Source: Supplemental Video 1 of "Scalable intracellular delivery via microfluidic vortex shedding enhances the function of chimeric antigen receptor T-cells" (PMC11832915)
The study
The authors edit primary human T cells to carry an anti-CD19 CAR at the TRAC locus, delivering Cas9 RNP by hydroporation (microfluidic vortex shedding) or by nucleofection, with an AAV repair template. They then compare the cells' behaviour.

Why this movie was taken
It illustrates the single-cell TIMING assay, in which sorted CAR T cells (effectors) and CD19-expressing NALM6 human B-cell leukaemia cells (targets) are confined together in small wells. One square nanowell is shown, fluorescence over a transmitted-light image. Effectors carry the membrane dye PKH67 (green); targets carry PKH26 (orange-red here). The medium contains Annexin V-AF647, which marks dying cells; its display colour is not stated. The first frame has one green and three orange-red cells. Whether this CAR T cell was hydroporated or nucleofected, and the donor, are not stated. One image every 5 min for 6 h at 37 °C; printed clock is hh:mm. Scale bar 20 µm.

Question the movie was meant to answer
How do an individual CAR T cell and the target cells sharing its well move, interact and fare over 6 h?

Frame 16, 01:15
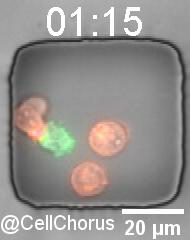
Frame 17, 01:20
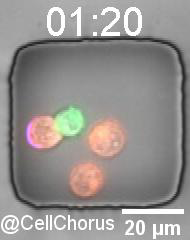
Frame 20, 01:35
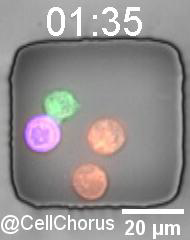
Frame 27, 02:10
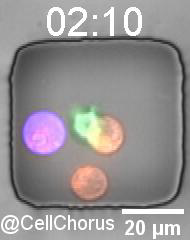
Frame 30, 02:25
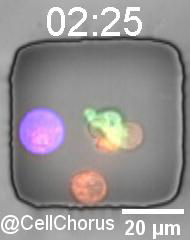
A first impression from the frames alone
The same reversible two-part deformation precedes Annexin V in every target. Seen: each target forms a pale, PKH26-poor lobe away from the T cell while PKH26 gathers at the contact. Each then rounds up again before clear Annexin V appears, about 5 min, 90 min and 20–30 min after the deformation. Inference: three out of three suggests a common event, perhaps a burst of target cortical contraction after perforin-driven calcium entry, or the T cell pinching the target. If it marks the hit, label-free shape could date lethal hits long before Annexin V. Known: blebbing and calcium entry follow perforin attack in other cells, but neither calcium nor perforin is imaged here.

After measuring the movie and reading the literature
Gripped leukaemia cells briefly distort before dying
In one movie of a single CAR T cell killing three leukaemia cells, all three victims distorted strongly in its grip and rounded up again around or before the time the death dye appeared, but the shapes and delays differed, and the cause was not tested.

What could not be tested comes first. There is one well, three targets, no gripped target that survives, no control without killing, and no calcium, perforin, actin or force signal. Whether the deformation marks a lethal hit is therefore unknown.

A single CAR T cell, hydroporated according to the legend, kills three NALM6 cells. The first reader proposed that each undergoes the same reversible two-part deformation before Annexin V.

Seen: 3 of 3 targets distort strongly in the grip and become roughly round again. In 71 frames of free targets the axis ratio never exceeds 1.25 and solidity never falls below 0.96; only small bumps appear. Target 1 is ragged at 01:10 and has a far-side bleb at 01:15. Target 2 has a pale far lobe at 02:25 and is a pale sphere with a bright contact piece at 02:30. Target 3 becomes multi-lobed at 04:25. It had been round at 03:15-03:40 in firm contact, though partly hidden later. Shapes in the grip were judged by eye, because masks fail there.

Against 'the same': the pale far lobe with bright contact dye holds in 2 of 3. In target 3 the dye at 04:25 is bright on the side away from the T cell, and at 04:30 the far cell is not dye-poor (84 against a free mean of about 79). Free cells reach opposite-side ratios of 1.8, covering the values at 02:30 and 04:35; 01:15, 02:25 and 04:25 exceed it. Target 2 also shows the bias when round. Colour is block-compressed and the cells overlap.

Lags to Annexin V differ: 5 min, about 105-115 min (not 90) and 20-30 min. Target 1 already carries a crescent when round, so a return to round without Annexin V holds in 2 of 3. Perforin or CTL contact is reported to expose phosphatidylserine rapidly, which fits target 1 but not target 2.

Inferred: a mixture of pulling by the motile T cell and early blebbing or shrinkage (about 50%). Target 2 is drawn to a point as the T cell leaves; target 1 shifts about 27 px in one frame. Target 2 lost about a tenth of its radius before swelling, measured in one of three.

The source paper plots timing, motility and effector death and shows hourly frames of this well, without mentioning target shape in what I read. The nearest opened work detects death by apoptotic bodies in the same nanowell assay; shape change before T-cell lysis is also known. What remains new is the reversible whole-cell lobing, in three cells. Many wells comparing killed with surviving gripped targets would decide.

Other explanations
1) T-cell pulling/pinching alone, about 25%. For: distortions coincide with T-cell repositioning; T2 teardrop. Against: T1 bleb on the far side; T3 round through much repositioning; T2 shrinkage.
2) One lethal-hit signature in every target, about 12%. For: 3 of 3 distort and die; T3's change is abrupt. Against: lags of 5, about 110 and 20-30 min; T3's form and dye layout differ; perforin or CTL contact is reported to expose phosphatidylserine rapidly, which fits T1 but not T2. No survivor to compare.
3) Other causes of the shape (membrane transfer, spontaneous blebbing, unrecognised imaging effects), about 13% together. Bright material by the T cell at f31, f55, f56 could be transfer, but the later T cell shows no evident red by eye. Free cells show small bumps only.
Separately, overlap, focus and compression probably explain part of the 'PKH26 gathers at the contact' claim (about 50%), but not the outline changes seen in transmitted light at f16, f31 and f54.

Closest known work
Nearest opened: PMC10563152 (passages): label-free detection of apoptotic bodies in TIMING nanowells at 5 min/frame; 70% of detected apoptosis events were missed by Annexin V, called late and inconsistent. Same: shape as a better death readout in the same assay. Different: apoptotic bodies, melanoma.
PMC8484462 (passages): T-cell-attacked melanoma cells lose projected area and gain density before lysis; used to classify killing. Same: shape precedes death. Different: adherent cells, 15-min frames, reversible lobing not described in the passages read.
PMC8410835 (passages): perforin-dependent calcium events from the contact, with sublethal recovery. Different: calcium, not shape.
PMC3171411 (passages): perforin or CTL contact rapidly exposes phosphatidylserine.
PMC7740088 (passages): review of synaptic protrusions and forces linked to perforin release. PMC9184626 (passages) cites Tamzalit 2019, which could not be opened.
PMC5978443 (opened): CAR T synapse and serial killing, no target shape.
Also opened for search words, not useful: PMC6881447, PMC10869718, PMC9813862. PMC12935997: abstract only.
Left as new: only the whole-cell lobing that reverses before Annexin V in gripped NALM6 targets, seen in 3 cells of one well with differing form.

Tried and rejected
Automatic masks of gripped targets merge cells or lose pixels under the T cell, so shapes in contact were judged by eye while free cells were measured; the two are therefore not strictly like for like. Radius fit for T3 too noisy. PKH26 polarity is not a reliable marker: free cells overlap f31 and f56. The f55 T-body point (34) missed the bright dye and is not used. All ten literature searches gave no title or abstract describing this reversible shape; they cover only open papers.

